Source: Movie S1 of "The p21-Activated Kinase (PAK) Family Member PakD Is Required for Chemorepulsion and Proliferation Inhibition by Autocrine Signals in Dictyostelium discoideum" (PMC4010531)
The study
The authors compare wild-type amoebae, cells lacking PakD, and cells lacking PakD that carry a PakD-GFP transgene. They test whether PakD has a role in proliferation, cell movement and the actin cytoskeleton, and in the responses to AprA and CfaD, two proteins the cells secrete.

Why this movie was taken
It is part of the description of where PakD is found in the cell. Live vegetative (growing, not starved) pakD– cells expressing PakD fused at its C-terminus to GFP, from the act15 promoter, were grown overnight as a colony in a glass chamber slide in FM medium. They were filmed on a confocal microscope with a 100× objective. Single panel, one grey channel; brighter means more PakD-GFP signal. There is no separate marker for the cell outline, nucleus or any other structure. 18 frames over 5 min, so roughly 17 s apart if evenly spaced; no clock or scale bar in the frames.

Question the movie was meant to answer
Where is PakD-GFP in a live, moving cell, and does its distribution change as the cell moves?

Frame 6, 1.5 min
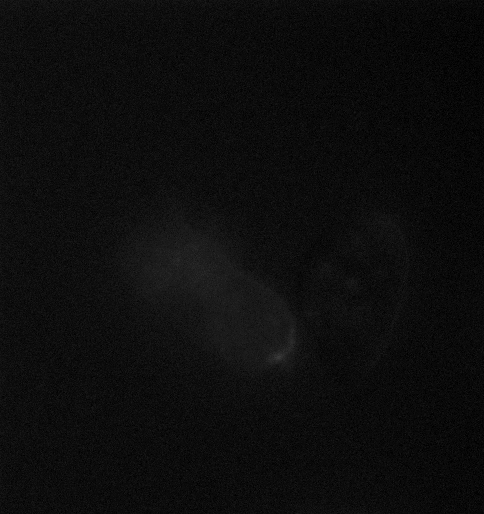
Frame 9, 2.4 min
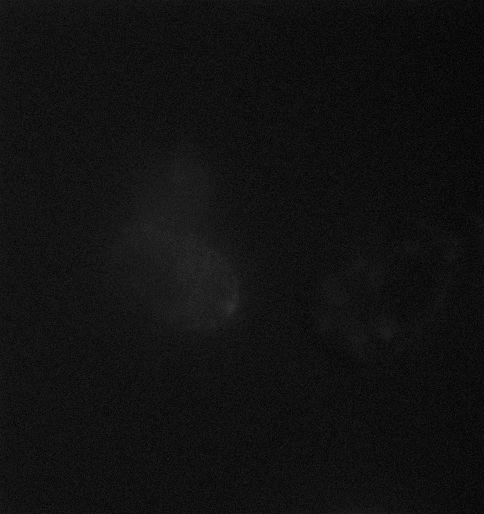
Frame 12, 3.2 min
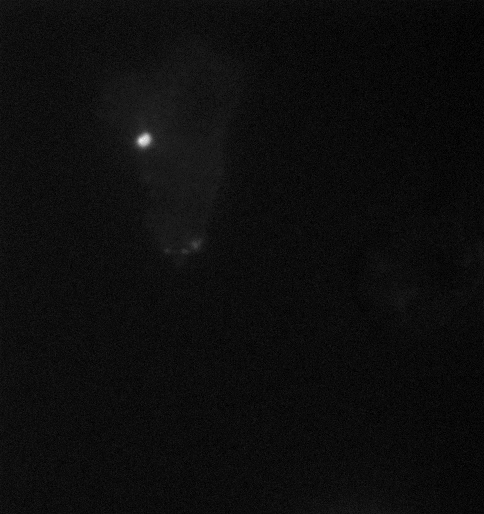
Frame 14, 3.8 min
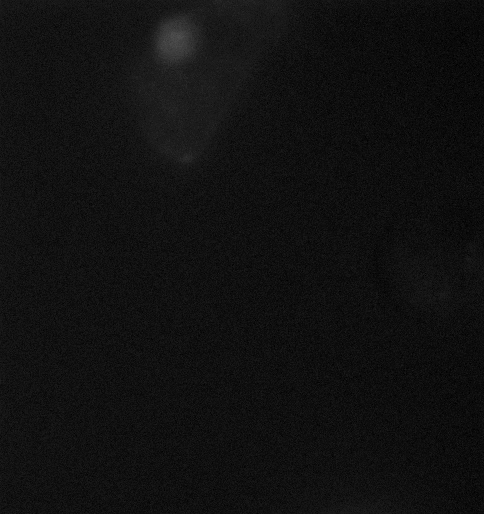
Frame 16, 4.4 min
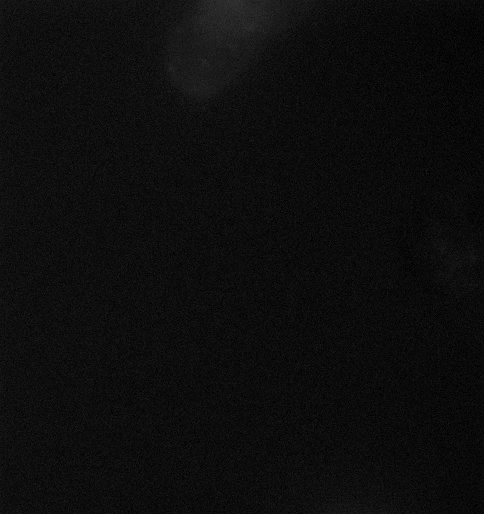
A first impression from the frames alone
A single compact PakD body runs forward through the cell ahead of the rear's retraction. Seen: between 2.6 and 2.9 min the body moves well forward while the rear tip hardly advances. By 3.2 min it lies against one side margin behind a frontal lobe. The tail makes its fastest advance between 3.2 and 3.5 min, when the body moves less than the tail. The body is therefore not carried at a fixed distance from the rear. Known: a Dictyostelium amoeba usually has one centrosome near its nucleus, and large vesicles or aggregates can be carried by motors or by cytoplasmic flow. Inference: the body could be a centrosome repositioning after the turn, a vesicle, or an overexpression cluster swept forward as the front extends. Its stop at the extreme margin is unusual for a centrosome. The background does not explain a single dominant body for a PAK.

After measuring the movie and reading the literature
Bright PakD spot outruns the tail, not the cell
In one filmed amoeba the bright PakD spot gains on the tail in two of three successive intervals, but most of this matches the cell's own stretching; a forward gain of 1-2 µm and a sideways shift of about 4 µm remain unexplained.

What is missing comes first. This is one cell, one body and three usable intervals, with no inert tracer, no depth information and no second movie. The cause of the motion cannot be tested, and one measurement goes partly against the explanation I favour.

The movie follows an amoeba carrying PakD-GFP with a single bright body inside. The first reader saw the body run forward before the tail retracted. As kinematics this is right: the body outpaces the tail in two of three intervals, 60 against 17 pixels and 60 against 49, and then the tail outpaces the body, 63 against 37. Saturation and drift do not explain it.

The tail is a poor reference in a stretching cell, whose front also advances 46 to 50 pixels per frame. I therefore measured the share of the cell's fluorescence lying behind the body, with the body's own light removed: 0.43, 0.49, 0.51, 0.50. Holding that share constant predicts the body within 4 to 12 pixels; holding the tail gap constant misses by 26 to 53. Along the axis of movement, then, most of the apparent run is the cell's own advance.

It is not all. In the first interval the body gains 1.1 to 1.3 µm on the cell's fluorescence, or 1.8 to 2.0 µm on its outlined area, at every threshold tried. In the second it shifts about 4 µm sideways relative to the cell's centre, toward the left lobe. Flow into that lobe, active transport or a change of depth could each do this. The body's blur changes threefold from frame 12 to frame 14, so depth is a real concern. I put bulk carriage as the main cause at about 60%.

The claimed stop at the margin fails: the body is near the left edge in frame 12 but moves another 4.4 µm and then lies farther inside.

The paper already shows the body. Figure 4B matches frame 12, and Figure 4C with the text reports no overlap with nucleus or a centrosome marker, which argues strongly against the centrosome idea. Figures 5 and 7 do not track it. Whether it is Golgi, another structure or a cluster is left open by the authors and by this movie.

The nearest opened work on such motion is in Acanthamoeba, where particles ride with the cell and also move relative to its centre. What is left as new is a single-cell track, of modest interest. A z-stack movie with an inert tracer and organelle markers would show whether the leftover motion is real.

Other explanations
Motor-driven or otherwise active movement of a non-centrosomal body: about 20%. For: the 10->11 excess and the sideways shift. Against: no axial excess in the other two intervals.

Focus, z or outline error as the main cause of the apparent gain: about 15%. For: sigma 4.9-15 px, blurred outline in frame 10, area and fluorescence estimates of the excess differ almost twofold. Against: the body, the rear patches and the large tail gap are all sharp in frames 11-12.

Centrosome repositioning: under 5%. Against: PakD-GFP does not overlap the DdCP224 centrosome marker in fixed cells (Figure 4C and text). For: centrosomes also shift sideways and recover within seconds on turns, so speed alone would not exclude it. This live cell has no marker.

Composition is a separate question: overexpression cluster, Golgi, an uncharacterised structure or a native self-aggregate cannot be told apart. The paper cites antibody staining of native PakD giving a similar punctum, partly unpublished.

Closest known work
PMC4010531 (source, opened in passages): same movie and body; identity tests against nucleus and centrosome; no tracking.

PMC5155589 (opened in passages; nearest for the motion): Acanthamoeba particles move with the cell plus extra motion relative to the cell centroid, driven largely by myosin II and flow. Same: separation of carriage from residual motion. Differs: species, many particles, fast imaging, perturbations.

PMC9179490 (opened in passages): centrosome and nucleus positions along the axis of migrating Dictyostelium, with transient sideways shift on turns. Same: compact body measured against cell centre and rear. Differs: centrosome, which the PakD punctum is not.

PMC11094012 (organelle positioning review): search abstract only, not opened.

Left as new: only a track of the PakD punctum relative to tail, front and cell mass, in one cell.

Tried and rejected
Saturation: none. Drift: neighbour shifts up to 13 px in y and 22 px in x; cannot create gaps inside one cell. Thresholds 4, 5, 6, 8, with area and fluorescence weights: same sign of the 10->11 excess in all 8 combinations, so my first reading of near-pure carriage was narrowed. Fixed distance from the front as the reference: worse than fluorescence share in both usable intervals. Early frames 1, 2, 3, 5: the body lies 12-34 px from the centroid, but the cell is turning and the body is lost in frame 4, so this is no independent repeat. Frames 14-15 discarded for shares; fits in frames 9 and 16 too broad to be the body. First neighbour-drift script crashed in a check, rerun in a check. Literature searches found no paper tracking a PAK punctum in a moving amoeba; PMC only, matching titles and abstracts.

